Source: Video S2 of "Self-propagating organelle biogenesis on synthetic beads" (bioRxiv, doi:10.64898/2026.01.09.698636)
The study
The authors inject synthetic beads into living early Drosophila embryos, where nuclei and centrosomes go through rapid, near-synchronous cycles in a shared cytoplasm. The 1 µm magnetic beads carry anti-GFP nanobodies, designed to capture one chosen GFP-tagged centrosome assembly protein. A magnet draws the beads to the embryo cortex, so they can be compared with the embryo's own centrosomes.

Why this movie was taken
It tests beads in an embryo expressing Polo-GFP, a kinase (PLK1 in humans) that regulates assembly of the pericentriolar material around centrioles. Green is Polo-GFP; magenta is Jupiter-mCherry, a microtubule marker. There is one panel, kept centred on a single bead (black asterisk). Spinning-disk confocal; the general methods describe projections of 41 planes 0.5 µm apart. The printed clock (min:s) runs from 00:00, about 20-30 min after injection, to 24:30; frames appear to be about 30 s apart (inferred from the frame count). Scale bar 5 µm.

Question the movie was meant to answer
How do beads in a Polo-GFP embryo behave over time, in Polo signal, microtubules and any centrosome formation, compared with the embryo's own centrosomes?

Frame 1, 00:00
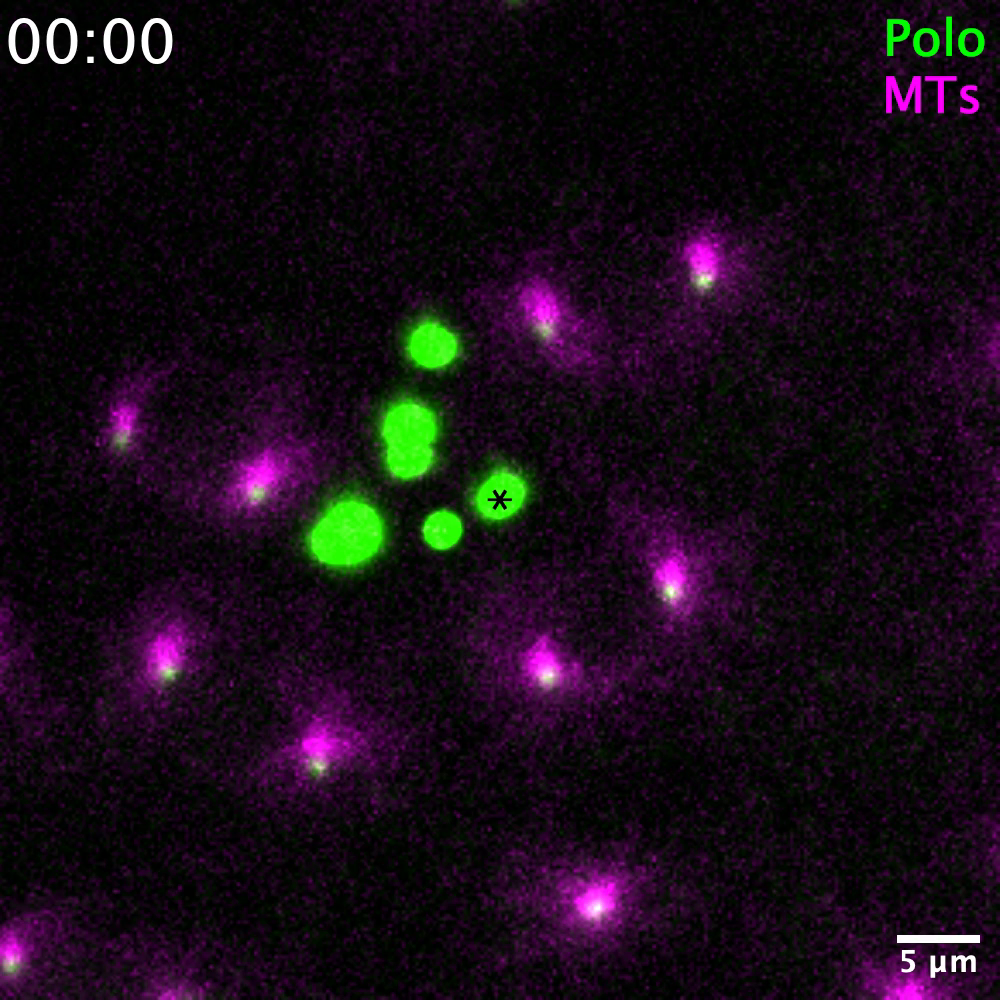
The early fly embryo is a syncytium: its nuclei share one cytoplasm, and each nucleus is served by centrosomes that duplicate and mature with every rapid cycle. A centrosome is a centriole pair wrapped in pericentriolar material, which nucleates and anchors microtubules. From other work, Polo docks first on Ana1 at the mother centriole and then on Spd-2 in the expanding material, where it phosphorylates Cnn so that a strong scaffold forms (PMC9156973). The experiment asks whether concentrating Polo on an inert bead is enough to start this assembly without a centriole, or whether Polo needs its normal partners and context.

At this moment the embryo's own centrosomes are active: each holds a small Polo focus with a dense microtubule aster beside it. The aster lies about 1 µm to the same side of the Polo at nearly every centrosome, so that offset is probably optical or a timing lag between channels. The beads have already captured far more Polo-GFP than any centrosome, yet neither the marked bead nor its neighbours have a detectable aster. Captured Polo is therefore not organising microtubules here so far. The bead signal is saturated, which enlarges the beads' apparent size and would hide further loading. The cycle stage is uncertain from one frame; separated single foci without visible spindles fit interphase or early prophase.

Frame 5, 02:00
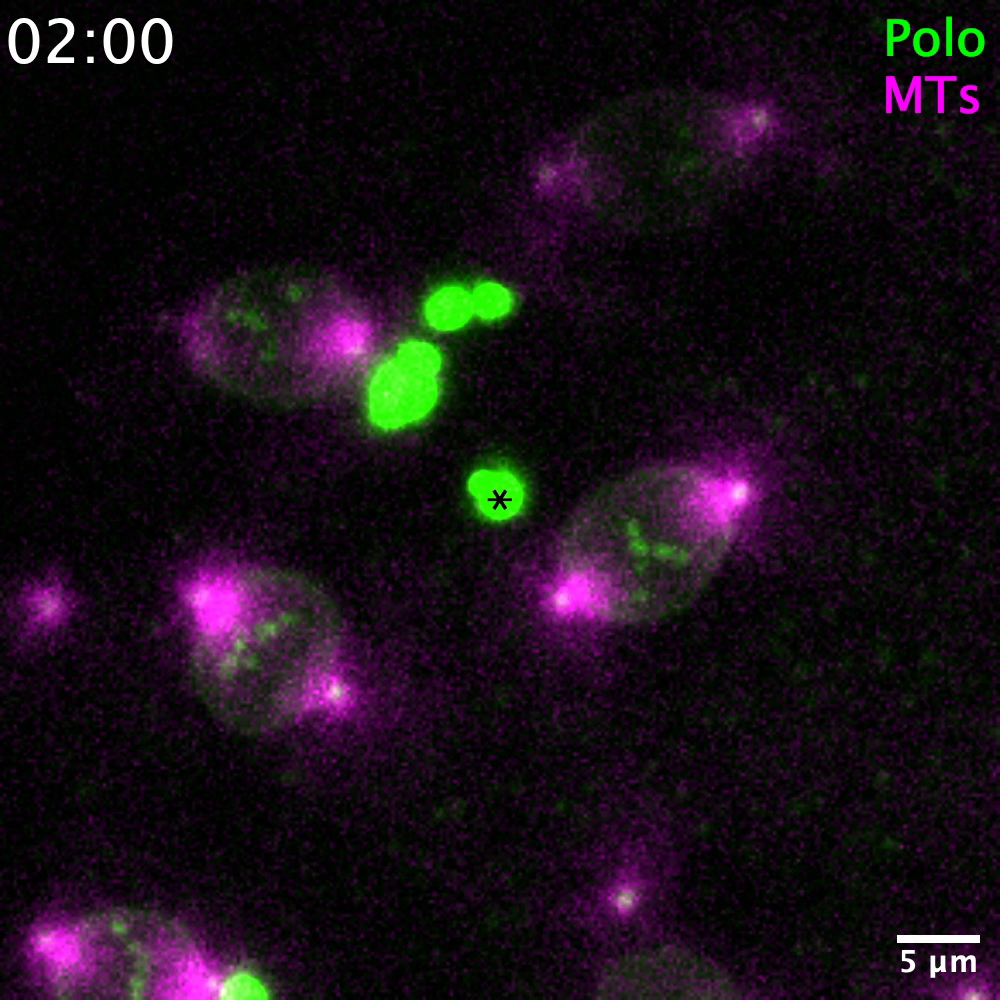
The nuclei have entered mitosis. Polo appeared in them as a faint, even haze by 01:00, strengthened by 01:30, then by 02:00 concentrated into small spots along the central chromosomes, probably kinetochores, and along the nuclear rim. In other work on these embryos Polo enters the nucleus only at mitotic onset, then marks the rim and kinetochores (PMC6261614), so the haze-free first frame was probably late interphase or the very start of prophase. Each pair of foci now flanks one nucleus. Over the final 30 s, asters that had been dimming brightened sharply and extended into the nuclear region. This fits nuclear envelope breakdown, which in fly embryos begins near the poles and lets microtubules reach the chromosomes as the spindle forms.

The beads share this mitotic cytoplasm, yet the marked bead, now touching a smaller neighbour, still has no aster. Mitotic entry has therefore not made its captured Polo organise microtubules so far. The microtubules beside the large bead cluster belong to an adjacent nucleus's centrosome. The shared Polo-aster offset soon disappeared, which favours movement between channel exposures over a fixed optical shift.

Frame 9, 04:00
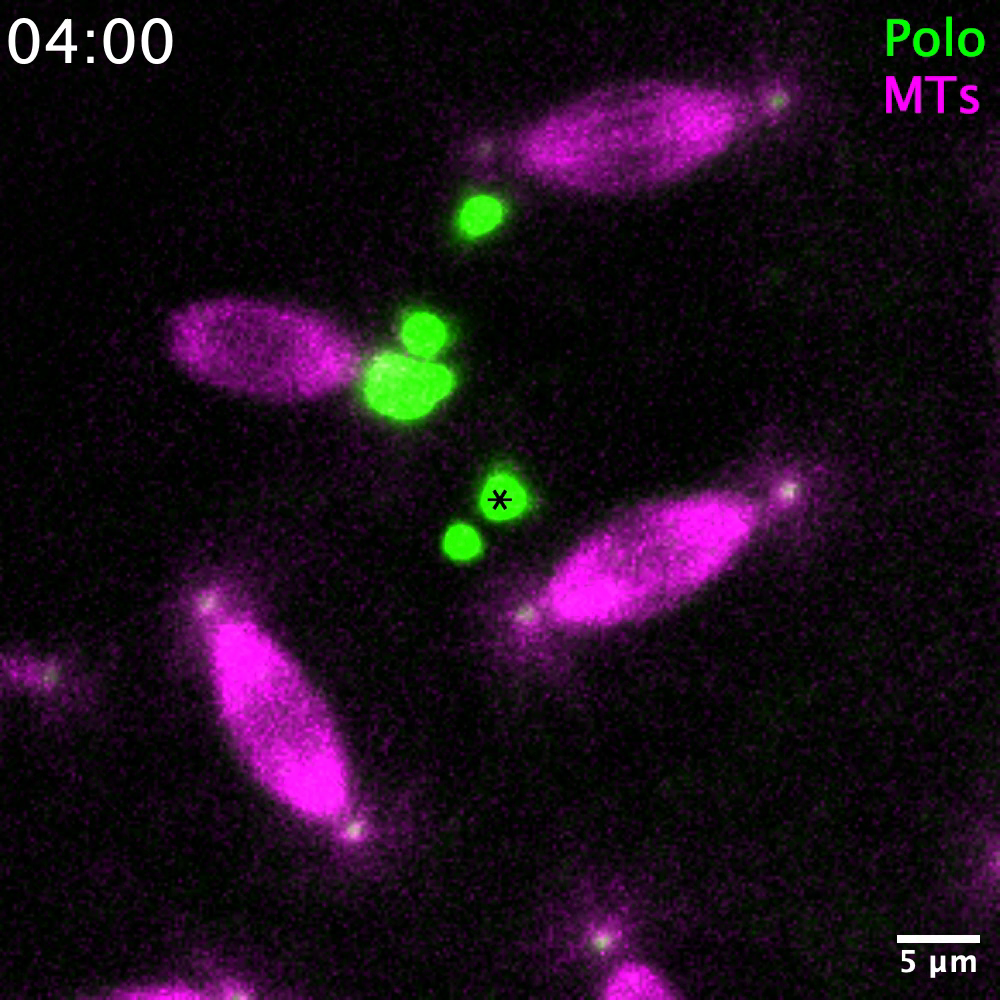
The nuclei have built bipolar spindles, probably reaching metaphase or the start of anaphase by 04:00. By 02:30 microtubules had already filled the nuclear regions, which supports envelope breakdown just before. The spindle beside the marked bead then lengthened from about 12 to 17 µm between Polo foci, more slowly toward the end. Its centrosomes now sit just beyond the spindle ends, so the dense bundles and the centrosomes are only loosely joined.

Chromosomal Polo gathered into a compact central mass by 02:30, as expected if chromosomes were congressing, and was still distinct at 03:00. It was faint at 03:30 and almost gone by 04:00. The Polo rim around the spindle, sharp at 02:30, faded over the same time. In other work kinetochore Polo falls as microtubules attach, which could explain the central loss, though the bright spindle may obscure weak signal. No chromosome marker or clear spindle midzone confirms anaphase.

Meanwhile the marked bead parted from its smaller neighbour by 03:30, and neither has an aster or joins a spindle. Captured Polo thus remains ineffective even while nearby spindles assemble vigorously, which argues against a general lack of tubulin.

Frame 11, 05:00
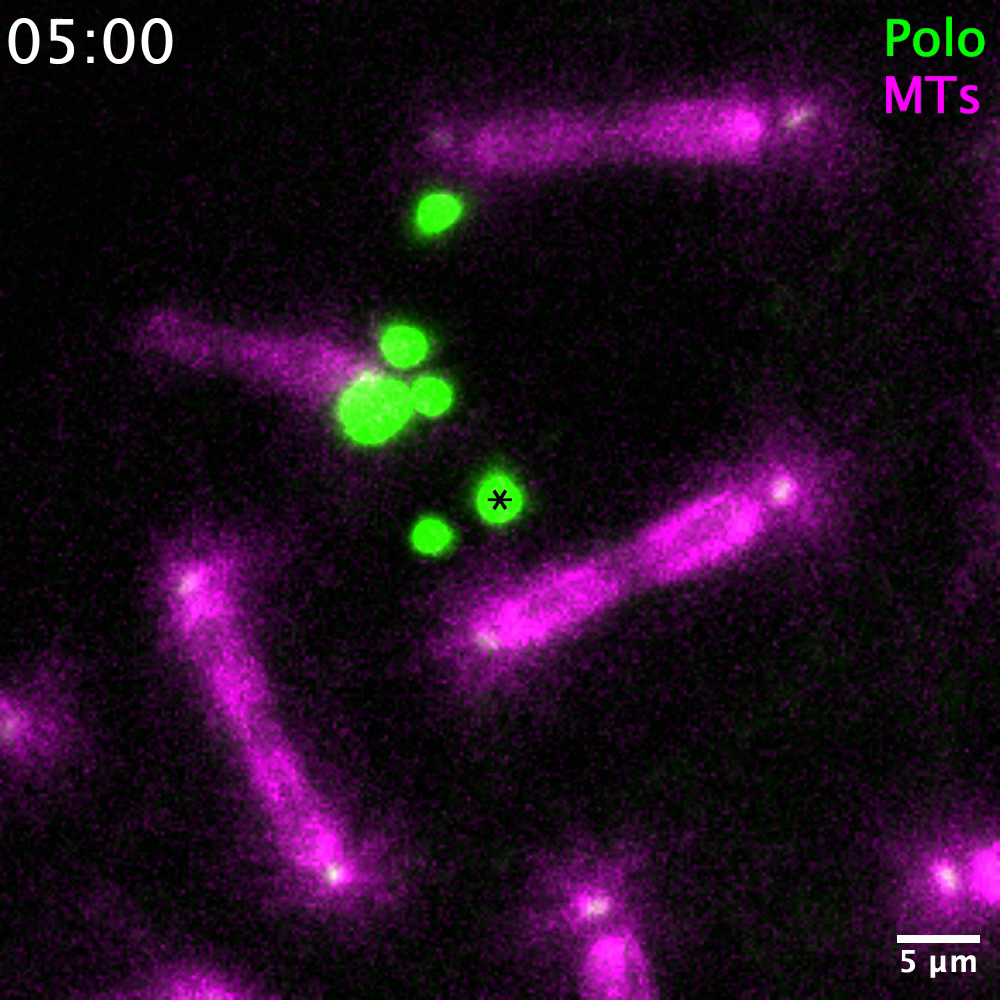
The nuclei are now in anaphase: the spindles have changed from barrels into two half-spindles joined by a thin bridge, the kind of midzone missing at 04:00. By 04:30 they were parallel-sided with thinner middles. The pole-to-pole distance beside the marked bead grew from about 17.5 to 19 and then 20 µm, consistent with anaphase B, in which midzone microtubules slide apart. The paler core in each half could be chromatin, but nothing labels it.

Asters have spread around the poles, while some centrosomal Polo foci look bar-shaped, possibly centriole pairs beginning to separate. In other work, falling Cdk1 activity at mitotic exit favours longer astral microtubules.

The marked bead still has no aster, so the anaphase cytoplasm does not activate its Polo either. The bead under the uppermost spindle moved about 2.5 µm alongside the adjacent pole, suggesting shared flow or aster contact. The pale spot at the large bead's edge is probably the neighbouring nucleus's centrosome.

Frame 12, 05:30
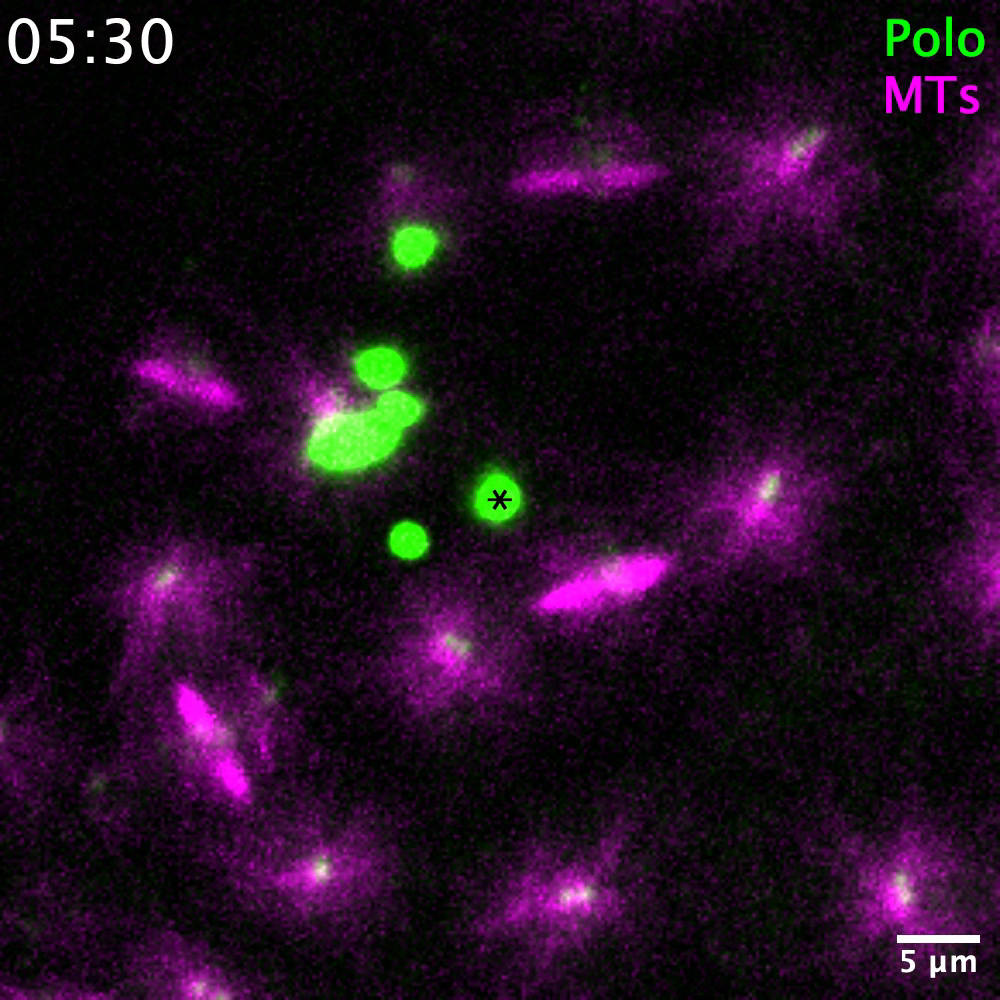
The nuclei have reached telophase. In only 30 s the half-spindles have largely disassembled, leaving a compact central spindle between each pair of poles. Beside the marked bead this remnant is about 9 µm long, while its centrosomes have moved from about 20 to 21.5 µm apart. Faint Polo has appeared at or just beside the middle of several central spindles. In other work Polo relocates to the midzone and binds proteins that bundle antiparallel microtubules, and this probably reflects that move.

The centrosomes keep radial asters as spindle microtubules vanish, and several Polo foci are now two-lobed. This strengthens the reading that centriole pairs are separating. The pale spot on the large bead cluster has grown an aster at the expected pole of the adjacent division, supporting its identity as an embryonic centrosome.

The marked bead and the isolated beads still lack asters, so their Polo has organised no visible microtubules from prophase to telophase.

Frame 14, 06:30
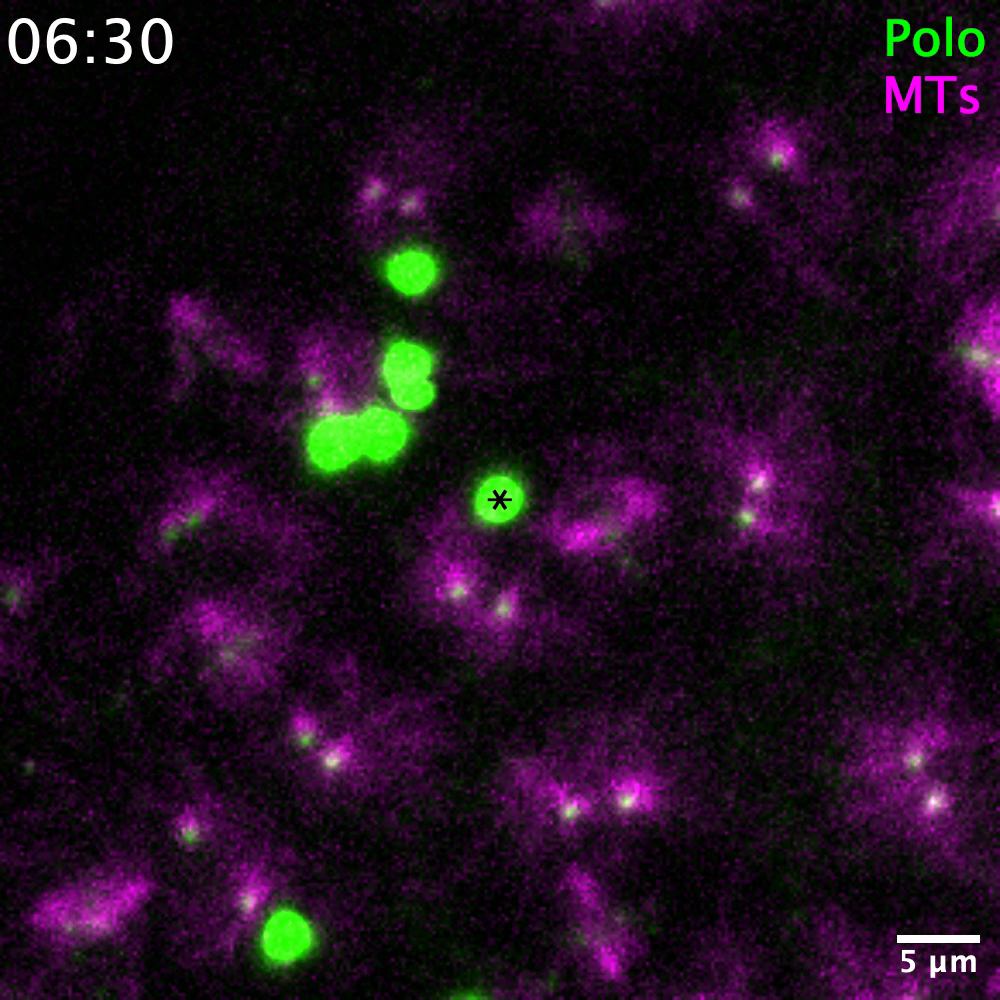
The embryo's centrosomes are now splitting in two as telophase ends. Near the marked bead, one two-lobed Polo focus became two spots about 1.6 µm apart by 06:00 and 2.9 µm by 06:30, each with its own microtubules. This confirms the earlier reading: the two centrioles at each pole have disengaged and will probably each organise a pole of the next spindle, pushed apart by motors or actin.

The central spindle has widened and faded, so its antiparallel bundles are loosening. At 06:00 Polo formed a thin bar lying across the bundles rather than along them, reaching beyond them in some divisions as a string of dots; by 06:30 it was weaker. The bar may mark the antiparallel overlap plus material in the plane between daughter nuclei, but its nature is a guess. Centrosome pairs have also moved back toward each other, from about 21 to 17.5 µm across the marked division and similarly in another. This probably reflects relaxation once the midzone stops pushing, though tilt could contribute.

The focus at the large cluster also split in two, as an embryonic centrosome should. The marked bead has not split. At 06:30 it took on a faint tint of the microtubule marker, strongest toward a centrosome now about 6 µm away, whose fibres reach it; the signal rises outward toward that centrosome, so it is not an aster of the bead's own. Its smaller neighbour has disappeared, probably by sinking out of the imaged depth.

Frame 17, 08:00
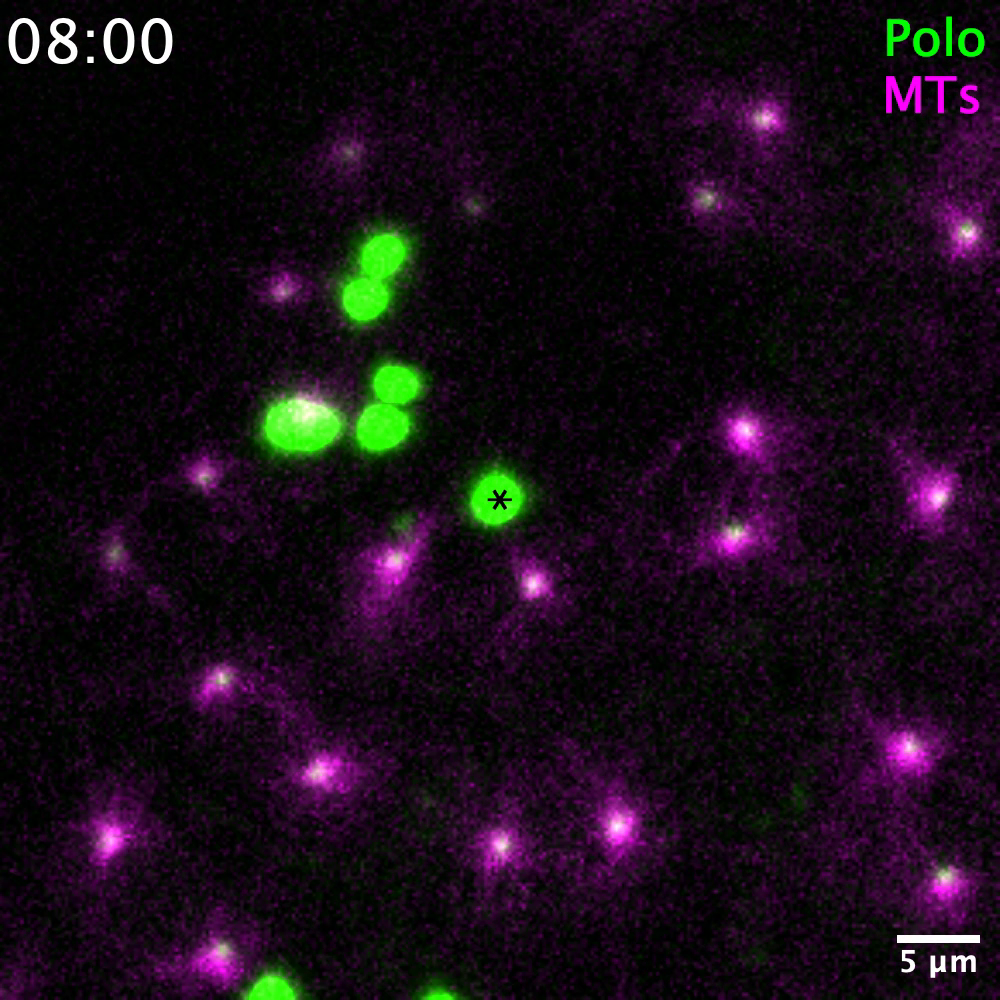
The embryo has left mitosis and its centrosomes are moving apart around the new nuclei, the step that sets up two poles for the next spindle. The pair below the marked bead went from 2.9 to 5.4 µm in the first 30 s, then more slowly to about 8.5 µm. Other pairs slowed similarly and now lie 6-7 µm apart. In other work cortical actomyosin, dynein and microtubules drive this separation. The last central-spindle bundles and their Polo vanished by 07:30. Microtubules now form compact, brighter asters centred on Polo, consistent with early interphase.

The aster at the large bead cluster is probably not bead-made: it separated from its sister from about 1.7 to 7 µm, matching ordinary pairs. It now overlaps one bead group, so an embryonic centrosome may be touching those beads.

The marked bead still has no aster, and its faint tint was gone by 07:00, as the neighbouring telophase fibres withdrew. The nearby centrosome has stretched its microtubules toward the bead's side, beside a faint new Polo patch, perhaps a bead resurfacing; one frame cannot settle this.

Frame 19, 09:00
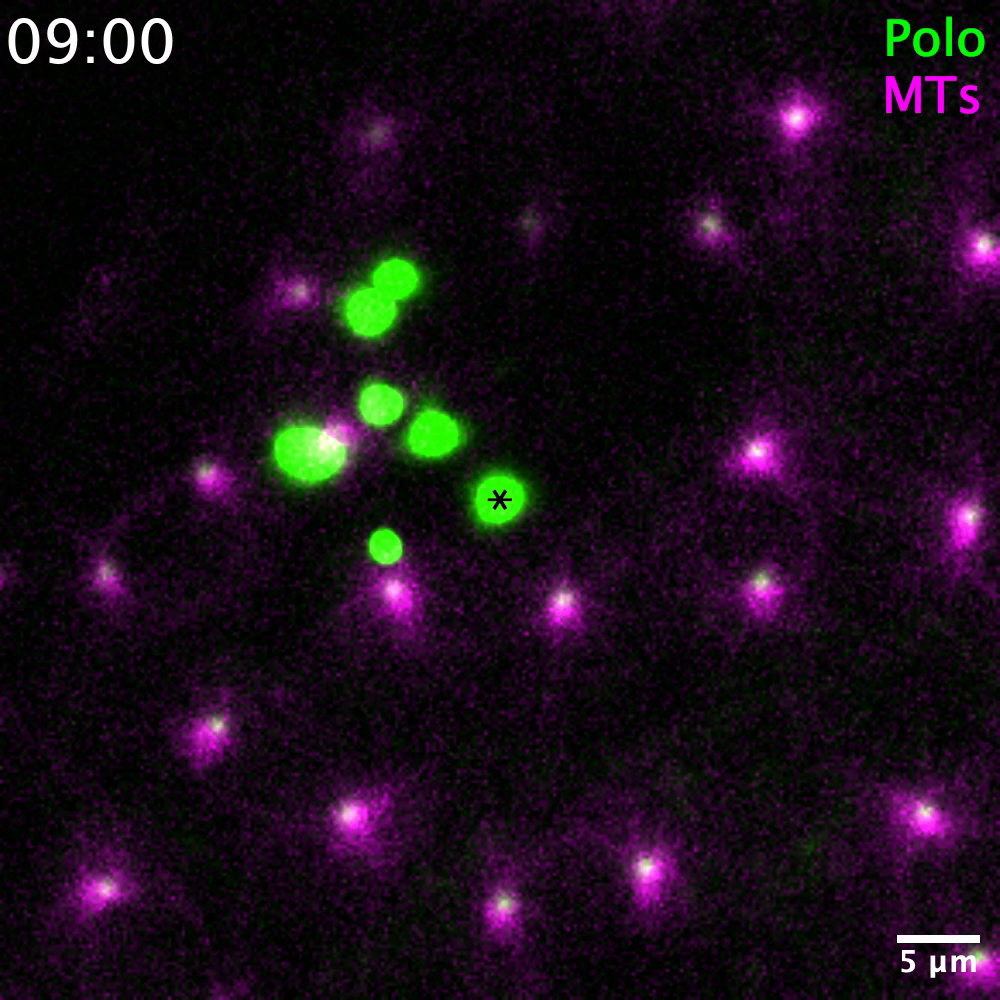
Sister centrosomes are still moving apart around the interphase nuclei, now at a steady pace. The pair below the marked bead widened from about 8.5 to 9.5 and then 10 µm, while several other pairs went from 6-8 to 8-10 µm. That places them nearer opposite sides of each nucleus, ready for the next spindle, and each keeps a compact aster.

The faint Polo patch beside the nearby centrosome became a round, saturated spot by 09:00. This supports a bead rising back into the imaged depth, since centrosomal Polo is far dimmer. Whether microtubules carried it is unknown. It has no distinct aster; the microtubules below it centre on the centrosome about 2.7 µm away.

The aster at the large bead cluster slid about 1 µm along it while separating from its sister, from about 7.5 to 9 µm. It is therefore not fixed to the beads, which strengthens its embryonic identity. The marked bead remains without an aster.

